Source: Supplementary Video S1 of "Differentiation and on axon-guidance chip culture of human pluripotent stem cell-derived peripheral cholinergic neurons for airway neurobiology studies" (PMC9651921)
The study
The authors direct human embryonic stem cells (H9/WA09) through vagal neural crest precursors towards peripheral cholinergic neurons using BDNF, over about 50 days, and culture them in ordinary plates or in a two-compartment microfluidic chip meant to separate cell bodies from axons.

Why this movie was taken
It accompanies the live-cell calcium imaging method. Cells are loaded with the dye Fluo-4 AM (green, brighter when calcium rises) and filmed on a confocal microscope in one field. In the protocol a chemical stimulus is added after 30 s: 60 mM KCl, or 100 µM methacholine. KCl is the likelier one here, but the file has no caption; whether this is a plate or a chip is also not stated. The methods give one image every 100 ms for 3 min, which does not match the 228 frames, so the real timing is uncertain. No scale bar or clock is visible in the first and last frames.

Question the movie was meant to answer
Does calcium in these cells change when a stimulus is added, and if so when and in which parts of the field?

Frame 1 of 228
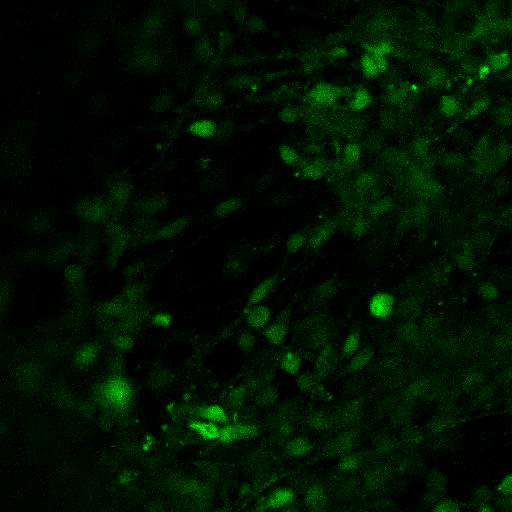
These are human stem-cell derivatives, steered through vagal neural crest toward the cholinergic neurons that would normally drive airway smooth muscle, and here they appear to be near calcium rest. Neurons hold cytosolic calcium around 100 nM, thousands of times below the level outside, using membrane pumps, exchangers and uptake into the ER. If KCl is the stimulus, raised external potassium will collapse the potassium gradient and depolarise every cell, but only those with voltage-gated calcium channels should answer with rapid calcium entry. Methacholine would instead act through muscarinic receptors, typically releasing ER stores. The test therefore asks which cells have acquired excitable machinery.

Most somata carry dim Fluo-4 signal, consistent with low calcium. Spindle-shaped cells with tapering ends lie along fine, roughly parallel processes, while rounder somata sit between them and a denser, layered mass blurs out of focus, so the culture is probably mixed in maturity and identity. A few cells are already bright, including a tight cluster of elongated cells and two isolated round ones. One frame cannot separate spontaneous activity from heavier dye loading or failing calcium control in stressed cells; the small bright fragments may be debris or blebs. Each cell's own baseline is the fair comparison.

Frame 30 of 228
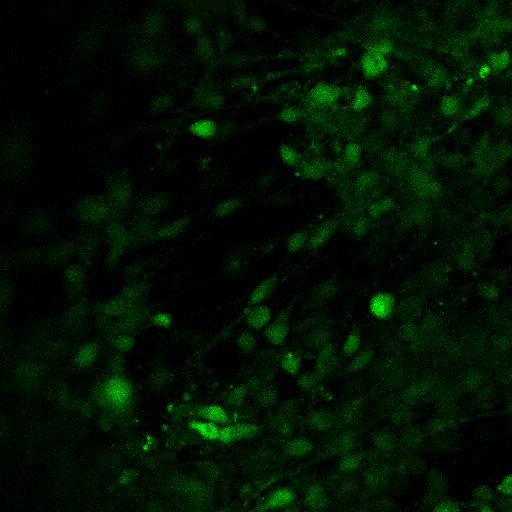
The culture as a whole is still holding its resting calcium, but single cells are already changing it on their own. A small soma at the edge of the dense mass gains about a third in Fluo-4 signal within the first six frames and then stays there. A bright cell standing apart beside the dense mass steps up by roughly a tenth near frame 20, and a soma deeper in the mass rises by about a quarter just before frame 30, while another near the mass's outer edge slowly loses signal. Their neighbours stay flat and these changes are not synchronised, so they probably reflect spontaneous influx or store release in single cells rather than a stimulus; slight local movement could imitate some of them.

The elongated cluster and the two isolated round cells have stayed at nearly the same level. This weakens the idea that they were caught at the peak of spontaneous transients, which would have decayed or recurred. Heavier dye loading, greater cell thickness or chronically raised calcium fits better, and a single-wavelength dye cannot separate these. No process lights up along its length, so nothing yet looks like depolarisation of whole neurons.

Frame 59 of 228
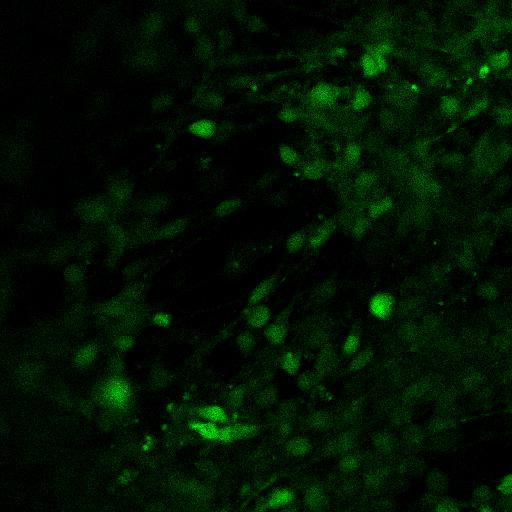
The culture is still without a common response: no group of somata, and no process, rises together, so nothing here looks like depolarisation-driven entry or a broad release from stores. Single cells continue to change independently. A compact soma in the dense mass gains about a third in Fluo-4 signal, mostly before frame 45, and a spindle-shaped soma beside the bright, isolated round cell gains about a fifth after that. A cell at the border of the field beside the dense mass steps up within a few frames near frame 41, while the soma that rose just before frame 30 sinks back to its starting level. That last rise and fall is what a slow, spontaneous calcium transient would look like. The fine processes keep their signal and the surrounding outlines stay fixed, so a general focus drift is a poor explanation, though one cell shifting slightly could still mimic a rise.

If the 228 frames evenly span the stated 3 min, the 30 s addition would fall near frame 38, within this interval. In other neurons, high KCl opens voltage-gated calcium channels and raises calcium within seconds of arrival. The lack of a shared response therefore suggests that the stimulus has not reached these cells, or that the timing differs.

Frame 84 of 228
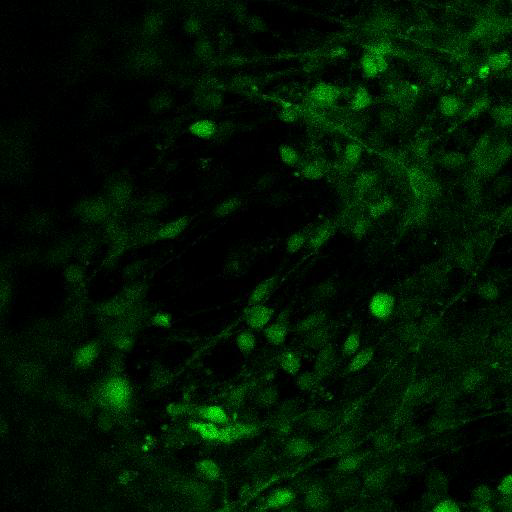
The quiet baseline has ended: from frames 79 to 81 many cells raise calcium together, in processes and in cell bodies at the same time. A process crossing the dense mass brightens, and within a frame or two so do the larger soma of the compact group, a soma below the elongated cluster and one at the border of the field beyond it. By frame 84 long, thin processes light up across the field. The soma below the cluster was barely detectable and has nearly tripled; a small round soma has almost doubled, and roughly a third of the cell bodies exceed their own baselines by a fifth. Almost no cell loses signal and outlines stay fixed, so focus drift cannot explain this onset.

The rise begins within a few frames in distant cells, which suggests that a bath-wide stimulus has arrived. Depolarisation opening voltage-gated calcium channels, as KCl would cause, fits well, though muscarinic store release is not excluded. The earliest responders are probably the more excitable neurons; most initially bright cells lag, although the upper cell of the elongated cluster has begun to rise.

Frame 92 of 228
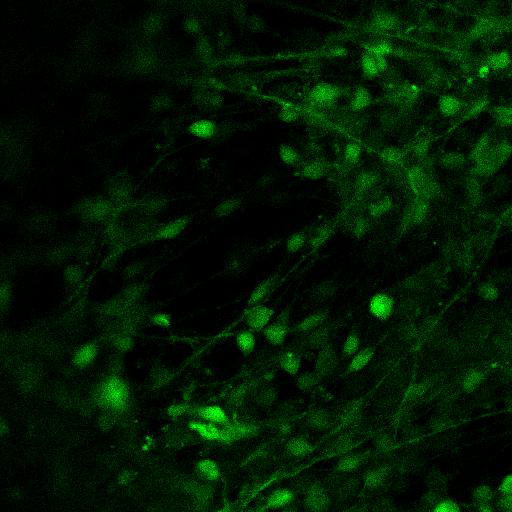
The calcium rise is spreading to more cells and persisting; just over half of the cell bodies now exceed their baselines by a fifth. Long processes approach their plateau a few frames ahead of most somata. The branched process between the small bright soma and the compact soma group was barely visible at frame 84; it emerges by about frame 88 and stands out along its length by frame 92. No clear front travels from one end of the field.

The delay is not a rule for every soma. A round cell in the compact group has climbed steadily since the onset to about three times its baseline, and the soma below the elongated cluster rises as fast as any neurite, while the larger soma of the compact group gains much less. Sustained depolarisation, with calcium channels opening along whole neurites, would explain this: in other neurons depolarised calcium signals develop faster in dendrites and are slower but larger in the soma (PMC9795003). Muscarinic release remains possible. The upper cell of the elongated cluster has gained about two fifths and its lower neighbour almost nothing, so even the initially bright cells differ in responsiveness. Around the blurred, bright round cell, the cell layer begins to slide slightly away from the cluster.

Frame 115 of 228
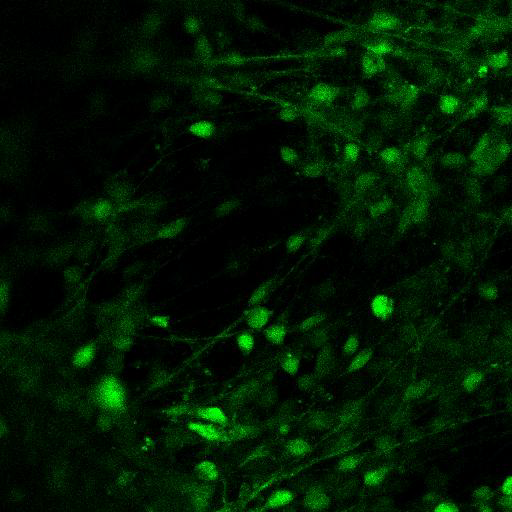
The calcium response reaches its overall maximum near frame 102 and then begins to fall, as cell bodies catch up with the neurites. The process through the dense mass fades a little and the branched process slightly, but the main shaft and the long lower processes hold. Several somata keep rising: a round one emerges within a diffuse patch beside a spindle-shaped cell and nearly doubles, and the larger soma of the compact group, which had lagged, gains about a quarter. Geometry could produce this order, since thin neurites fill quickly and somata more slowly.

The cell layer also deforms. The cells around the blurred, bright round soma slide away from the elongated cluster by a fifth to a third of a soma diameter, while those near the isolated round cell hardly move, so this is not simple stage drift. Several somata tighten in outline by roughly a sixth or more. The movement followed the calcium onset by a few frames and grows smoothly. Calcium-triggered contraction of non-neuronal cells or a volume change caused by the added solution could produce it; the movie cannot say which. Cells carried through the focal plane would gain or lose signal, which probably explains why one end of the elongated cluster and a rounded soma in the dense mass dim. The late somatic gains are therefore weaker evidence of calcium entry than the onset was.

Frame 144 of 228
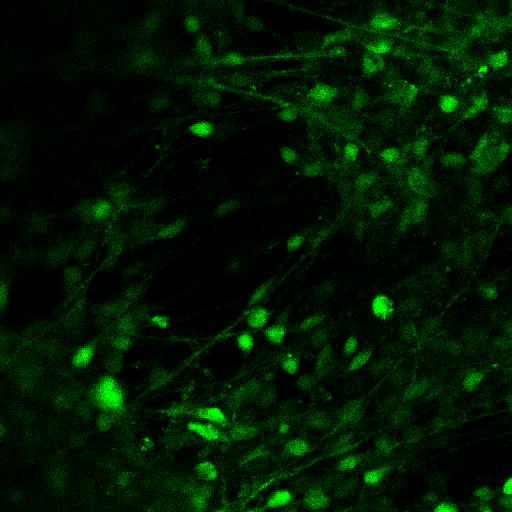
The calcium response is slowly declining overall, and individual cells now diverge; no second wave of responders appears. The thin side branch reaching toward the small bright soma loses about a quarter of its gain, and the process through the dense mass about a third, while the main shaft beside the compact group and the long lower process barely change. The decline is gradual, without a front moving along any process. Among cell bodies, the compact group's round soma holds, its two neighbours and a soma in the dense mass still gain a tenth or more, and the soma below the elongated cluster starts to fall.

If the stimulus is still in the bath, pumps and exchangers are probably now outpacing entry through partly inactivated channels, at least in the thin branch. The somatic differences are harder to read, because the layer around the bright round cell continues to slide, though more slowly, and that cell now looks sharper and larger as if carried into focus. Bleaching does not explain opposite changes in neighbouring cells, and no bleaching was evident before the onset. This slow decay still does not separate KCl from methacholine.

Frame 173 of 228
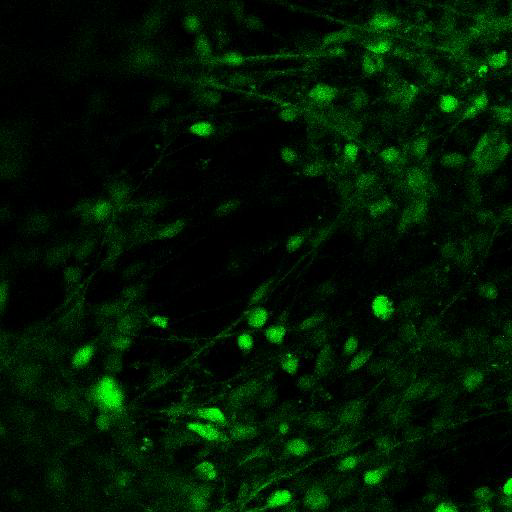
The culture is moving toward a steady state, with calcium entry and removal nearly balanced in neurites and a slow decline in some somata. The main shaft, the long lower process and the thin branch toward the small bright soma scarcely change. The branch still keeps about half of its gain, although it was barely visible before the response, so its clearance has slowed well short of baseline. The soma in the diffuse patch and one in the dense mass lose about a tenth of their Fluo-4 signal, whereas two somata of the compact group still creep upward; more cell bodies are falling than rising.

With stimulus probably still in the bath, a small sustained influx, through incompletely inactivated voltage-gated channels under KCl or store-operated channels under methacholine, could hold the residual level. In cultured neurons, KCl keeps calcium raised for as long as it is present and, at 10 mM or more, silences spiking (PMC7711227), so the lack of repeated calcium spikes is expected under KCl. It does not identify the stimulus. The sliding of the layer around the bright round cell has nearly stopped, but its displaced cells have not returned.

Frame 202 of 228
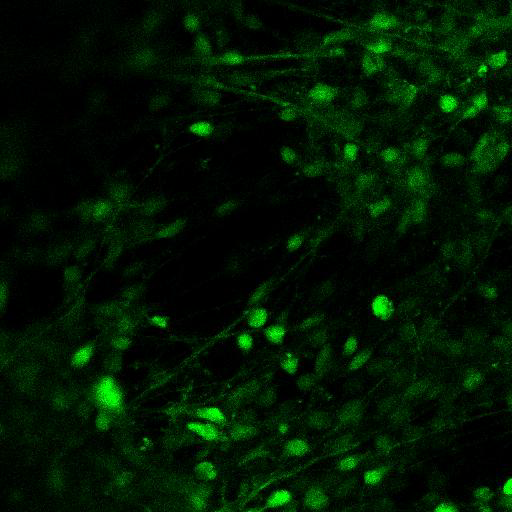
The culture remains near its late plateau, with no repeat spike and no cell returning abruptly to rest, but some somata are slowly clearing calcium while the neurites hold. The round soma of the compact group, the spindle-shaped cell near the bright round cell and the soma in the diffuse patch lose roughly 5 to 10% of their Fluo-4 signal; another soma of the compact group stays level. The thin branch toward the small bright soma, the main shaft and the long lower process keep their signal. Bleaching should dim all of them alike, so the uneven decline suggests that removal slightly exceeds entry in some cells, although slow movement through the focal plane could add to it.

A small rounded body against the bright round cell keeps brightening, as it has since the onset. It may be a neighbouring soma carried into focus by the shifting layer; a bleb, which would suggest stress, is not excluded. Elsewhere somata show no clear injury. Muscarinic agonists produce calcium oscillations in some cell types, such as human oligodendrocyte progenitors (PMC9007940); their absence mildly favours steady KCl depolarisation, but does not exclude methacholine, which can also give a smooth plateau.

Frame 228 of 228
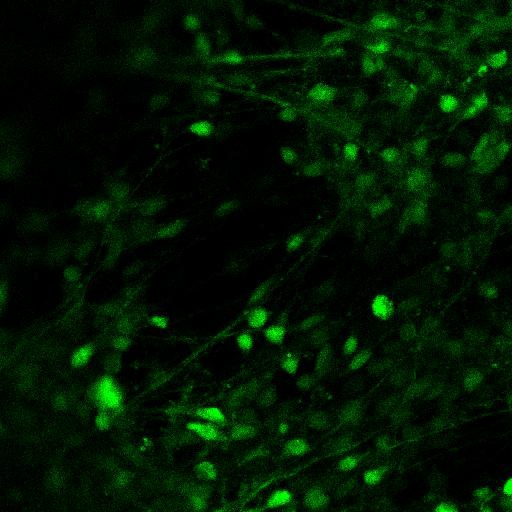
The culture ends the recording still on its late plateau, with calcium entry and removal nearly balanced and no repeat spikes. One small, blocky soma in the dense mass loses Fluo-4 signal gradually while close neighbours hold theirs. It is the compact soma that had brightened on its own before the stimulus response, and it barely reacted at the onset, so it may be regulating calcium at its own pace; a small movement could do the same. The thin branch toward the small bright soma, the main shaft and the long lower process all remain traceable with little further loss. The rounded body against the bright round cell brightens a little more, probably still moving into focus.

Overall, calcium did change: it rose from frames 79 to 81 in neurites and selected somata together, spread to more than half of the cell bodies, and only partly recovered, with about two thirds of the peak rise across the field remaining. That fits sustained depolarisation of excitable neurons within a mixed culture. Without a marked addition, washout or channel and receptor blockers, KCl remains only the likelier stimulus, and cholinergic identity is untested.

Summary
Neurons keep cytosolic calcium low with pumps, exchangers and ER uptake. Depolarisation admits calcium through voltage-gated channels, while muscarinic agonists typically release it from stores; Fluo-4 reports either. This mixed culture rests as a whole through about frame 78, although a few single cells change their calcium spontaneously. From frames 79 to 81 processes and selected somata across the field brighten together. About a third of cell bodies exceed baseline by a fifth at frame 84, just over half at frame 92 and about three fifths at frame 115. The overall signal peaks near frame 102 and then declines slowly, keeping about two thirds of its rise at frame 228, without repeat spikes. Spread evenly over 3 min, onset would fall near 63 s; at 100 ms per frame, near 8 s. Neither matches the stated 30 s.

A second change follows. From about frame 84 the cell layer around the blurred, bright round cell slides away from the elongated cluster, eventually by a third to half of a soma diameter, while other regions hardly move. The onset itself came before this and brought almost no losses, so it is a genuine Fluo-4 rise. Gains and losses after about frame 93 mix calcium with cells moving through the focal plane.

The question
Largely answered for when and where, not for which stimulus. Fluo-4 signal rises abruptly from frames 79 to 81 after a baseline with no shared change. The rise appears in long processes through the dense mass, along the lower edge and beside the compact soma group, and at the same time in some somata; others join over the next 20 to 30 frames. Many cells change little, and the initially bright cells range from almost no change to a clear gain. The near-simultaneous onset fits a bath-wide stimulus, and calcium entry is a reasonable explanation. The addition is unmarked and the timing uncertain. Two other fields in the paper (Videos 4 and 5) also brighten in both neurites and somata, but Video 3 is the same recording as this one, so it is not a repeat. The movie cannot identify KCl or methacholine, or show that responders are cholinergic.

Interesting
Neurites and the earliest somata start together, but processes typically reach half of their rise about four frames before cell bodies. Thin processes may fill faster, as depolarised dendrites do in hippocampal neurons (PMC9795003), or carry more calcium channels. Confidence is moderate for the order and low for the cause. Faster imaging of single traced neurons, then channel blockers, would test it.

The cell layer deforms after the calcium rise. Non-neuronal cells may contract, or cells may change volume in the added solution; fluid disturbance is less likely because the movement grows smoothly over many frames. Confidence is high for uneven movement and low for its cause. Some cells that dim, including a rounded soma in the dense mass, probably leave the focal plane. An osmotically matched control, a myosin inhibitor and z-stacks with a calcium-insensitive dye would separate these.

Signal remains raised to frame 228 without oscillations. In other neurons KCl keeps calcium raised while it is present and suppresses spiking (PMC7711227); store-operated entry could also sustain a plateau. Confidence is high for the persistence and low for the mechanism. Washout, calcium-free medium, nifedipine and atropine would discriminate, and staining the same field for neuronal and cholinergic markers would identify responders.

